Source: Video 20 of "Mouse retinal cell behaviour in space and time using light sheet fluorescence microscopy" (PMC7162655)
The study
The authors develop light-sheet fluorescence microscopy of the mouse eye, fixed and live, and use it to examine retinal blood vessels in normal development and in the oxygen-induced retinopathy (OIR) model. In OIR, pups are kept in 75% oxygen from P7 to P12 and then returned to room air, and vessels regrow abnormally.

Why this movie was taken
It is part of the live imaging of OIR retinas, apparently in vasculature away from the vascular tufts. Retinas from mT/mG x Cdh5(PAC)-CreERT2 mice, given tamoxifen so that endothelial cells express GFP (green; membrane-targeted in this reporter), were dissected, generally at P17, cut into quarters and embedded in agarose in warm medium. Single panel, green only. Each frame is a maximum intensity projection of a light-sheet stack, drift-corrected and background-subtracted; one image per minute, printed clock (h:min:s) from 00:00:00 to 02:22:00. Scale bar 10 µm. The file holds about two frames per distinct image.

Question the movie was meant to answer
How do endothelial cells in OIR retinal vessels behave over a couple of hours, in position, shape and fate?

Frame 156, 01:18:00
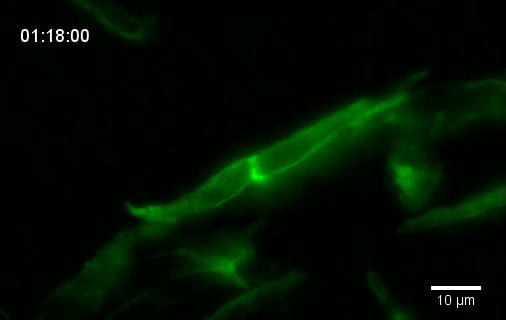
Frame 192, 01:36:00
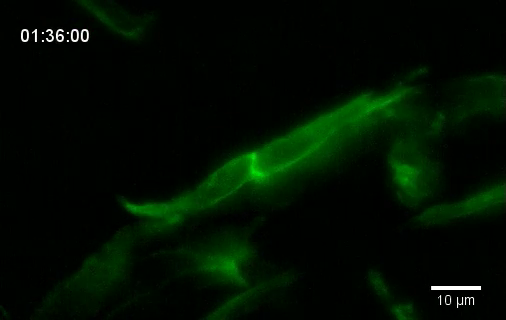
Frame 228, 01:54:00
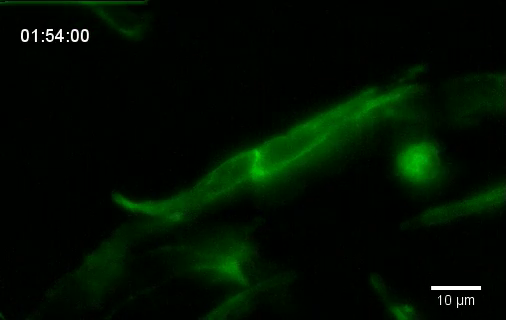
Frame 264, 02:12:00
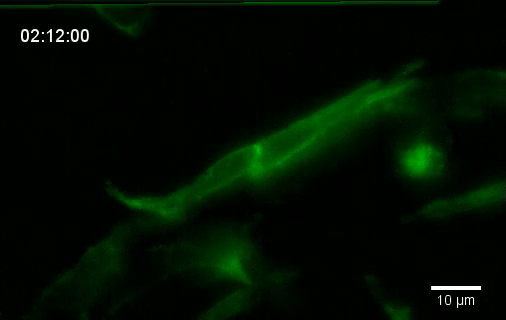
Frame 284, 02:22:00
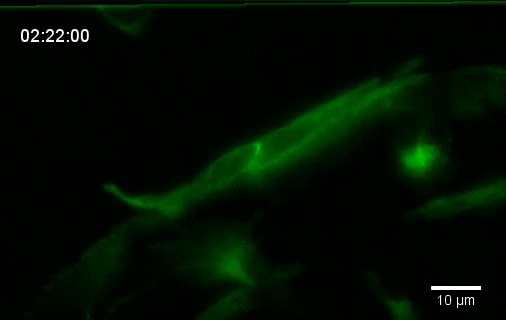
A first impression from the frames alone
An apparent bridging endothelial cell collapses into a blebbing ball within minutes while adjacent endothelium stays intact. Seen: the cell stays irregular for about 100 min, becomes a cup with one tail at about 107-108 min and a compact ball by 114 min. It blebs until about 130 min, then goes quiet without dividing, respreading or visibly fragmenting. The two sisters, one vessel segment away, keep spreading, so the event is local and not a collapse of the whole field. Known: OIR hyperoxia can kill endothelial cells, while flow-dependent pruning proceeds mainly by migration. Inference: this could be regression of a connecting segment by sudden detachment, with or without apoptosis, in room-air-stage tissue without flow. Light or dissection damage to one cell is a serious alternative.

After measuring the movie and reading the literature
A retinal vessel cell abruptly rounds up, perhaps dying
In a cultured diseased mouse retina, one vessel-lining cell that had slowly drawn away from a neighbouring vessel suddenly rounded into a small bubbling ball and did not spread again in the half hour left, which fits the cell death the authors briefly mention for this movie but is not proved to be death.

Death is untested here: there is no death marker, nuclear label, z-stack or dose series, and the count is one cell in one movie.

The event itself is real. A membrane-GFP endothelial cell near the branch point is irregular until 106 min. In the next image it is a cup with one tail towards the upper vessel; the tail is resorbed by about 111 min, leaving a ball. The step is 14 robust deviations above baseline and absent from the sisters, lower vessel and stellate cell at that minute; neighbouring patches move less than half a pixel. In a finer scan the collapse is the largest step, but the known division also registers. Blebs come in bursts until about 125 min and stop by about 132 min. The ball falls from 42 to 24 um2, with one re-expansion to 33 at 126 min, and neither divides nor respreads in the 28-30 min left.

The 'bridge' account needs changing. The cell touches both vessels in projection at the start, but its lower contact fades well before the collapse: 52 to 20 by 106 min, while two joined control lines keep 86-93% of their value. It was no longer a bridge when it collapsed. Loss of the upper tether is seen by eye but was not picked up by the line measure.

What does it mean? Recoil, blebbing and lasting rounding fit a dying cell, and the authors report apoptosis for this movie. I put this at 55%, because rounding is not specific: a rounded sprout tip in normal Video 5 becomes spiky again within about 25 min, and a spread cell in Video 19 throws a large bleb within a minute. Non-lethal detachment is thus a serious rival. Mitosis is less likely, as the dividing neighbour cleaved while elongated and was much larger. Light or explant stress could be the cause; bleaching is clear, but timing is weak evidence, since Video 19 has abrupt steps early too. A lasting whole-cell ball appears in 0 of 4 other movies opened, one of them too coarse to tell.

The source paper names apoptosis in one sentence. Figure 7e stops at 60 min with its arrow on the dividing pair, and Figure 4 gives only normal tissue. Endothelial death with vessel regression is known from ischemic retinopathy, normal retina, where failed integration is proposed, and live zebrafish brain. What is left is the order seen in one cell, contact loss then collapse, which illustrates a reported event and does not establish a mechanism.

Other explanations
1. Live detachment with blebbing or temporary rounding, no death: about 30%. For: Video 19 bleb within one minute, which the paper calls blebbing-based motility; recovered rounded tip in Video 5; ball re-expansion at 126 min. Against: here the whole cell balls up and stays so for about 28 min; the Video 5 tip stayed attached to its sprout.
2. Light or dissection damage as the cause: competes over cause, not over the event, and takes perhaps half of the death share. For: sisters and lower vessel lose about 40-50% of signal by the end; cut quarters, no dose control. Against: neighbours keep their shape; the authors saw no endothelial apoptosis in normal live retinas, though those were P4-P5. Lateness does not support it well: Video 19 also has abrupt steps at 0-1, 82 and 98-99 min.
3. Mitotic rounding: about 8%. For: 28 min of ball is short, and division occurs in this movie. Against: the one dividing cell here kept an elongated outline (119-157 um2, connected vessel included) and was cleaved by about 8 min, the ball is 42 falling to 24 um2. Control n = 1, and its rounding phase before the movie is unseen.
4. Movement into the stack or focus making a cell seem to collapse: about 7%. For: ROI signal relative to sisters rises about 45% in 6 min. Against: tail shortening and lifting of the body in sequence.

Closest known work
PMC7162655 (source, opened) is nearest: same movie, apoptosis stated in one sentence, without description or marker.
PMC7410052 (opened, passages): ischemic retinopathy; hyperoxia-stage endothelial apoptosis, capillary closure without apoptosis, side branches classed attached/disrupted/detached; explants imaged every 30 min. Same: detachment and death are separable. Differs: stage and time scale.
PMC4401640 (opened, passages): 4.8% of P6 retinal regression profiles carry caspase-3-positive cells; suggests death when cells fail to integrate into neighbouring segments. Same idea; fixed normal retina.
PMC6031709 (opened, passages): larval zebrafish brain, 8 of 55 prunings with endothelial apoptosis, caspase-3 confirmed, 1 h interval. Same kind of event; other animal, coarser time.
PMC3795766, PMC4401649 (openings only): zebrafish pruning by rearrangement and detachment.
Left as new: only the minute-scale order, contact loss then collapse, in one cell.

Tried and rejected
Drift or jolt at 107 min: rejected by patch registration. File duplicates each image; distinct images used. Fixed-threshold segmentation discarded, it merged cell and branch. Fixed-threshold dark-gap width failed, reading zero until 100 min. Line-contact method invalid at 20-60 min for the lower contact and blind to the upper one. My earlier statement that nothing else exceeds z 8 held only for large boxes and is withdrawn. My earlier argument that abrupt events come only late is withdrawn (Video 19 steps at 0-1, 82, 98-99 min). Shared glitch between Videos 18-20: correlations 0.10, -0.29, 0.06, unsupported. Block scan of Video 6 fires at least 40 times on 20-min images and is not comparable; Video 5 gives 0 events in 18 blocks.

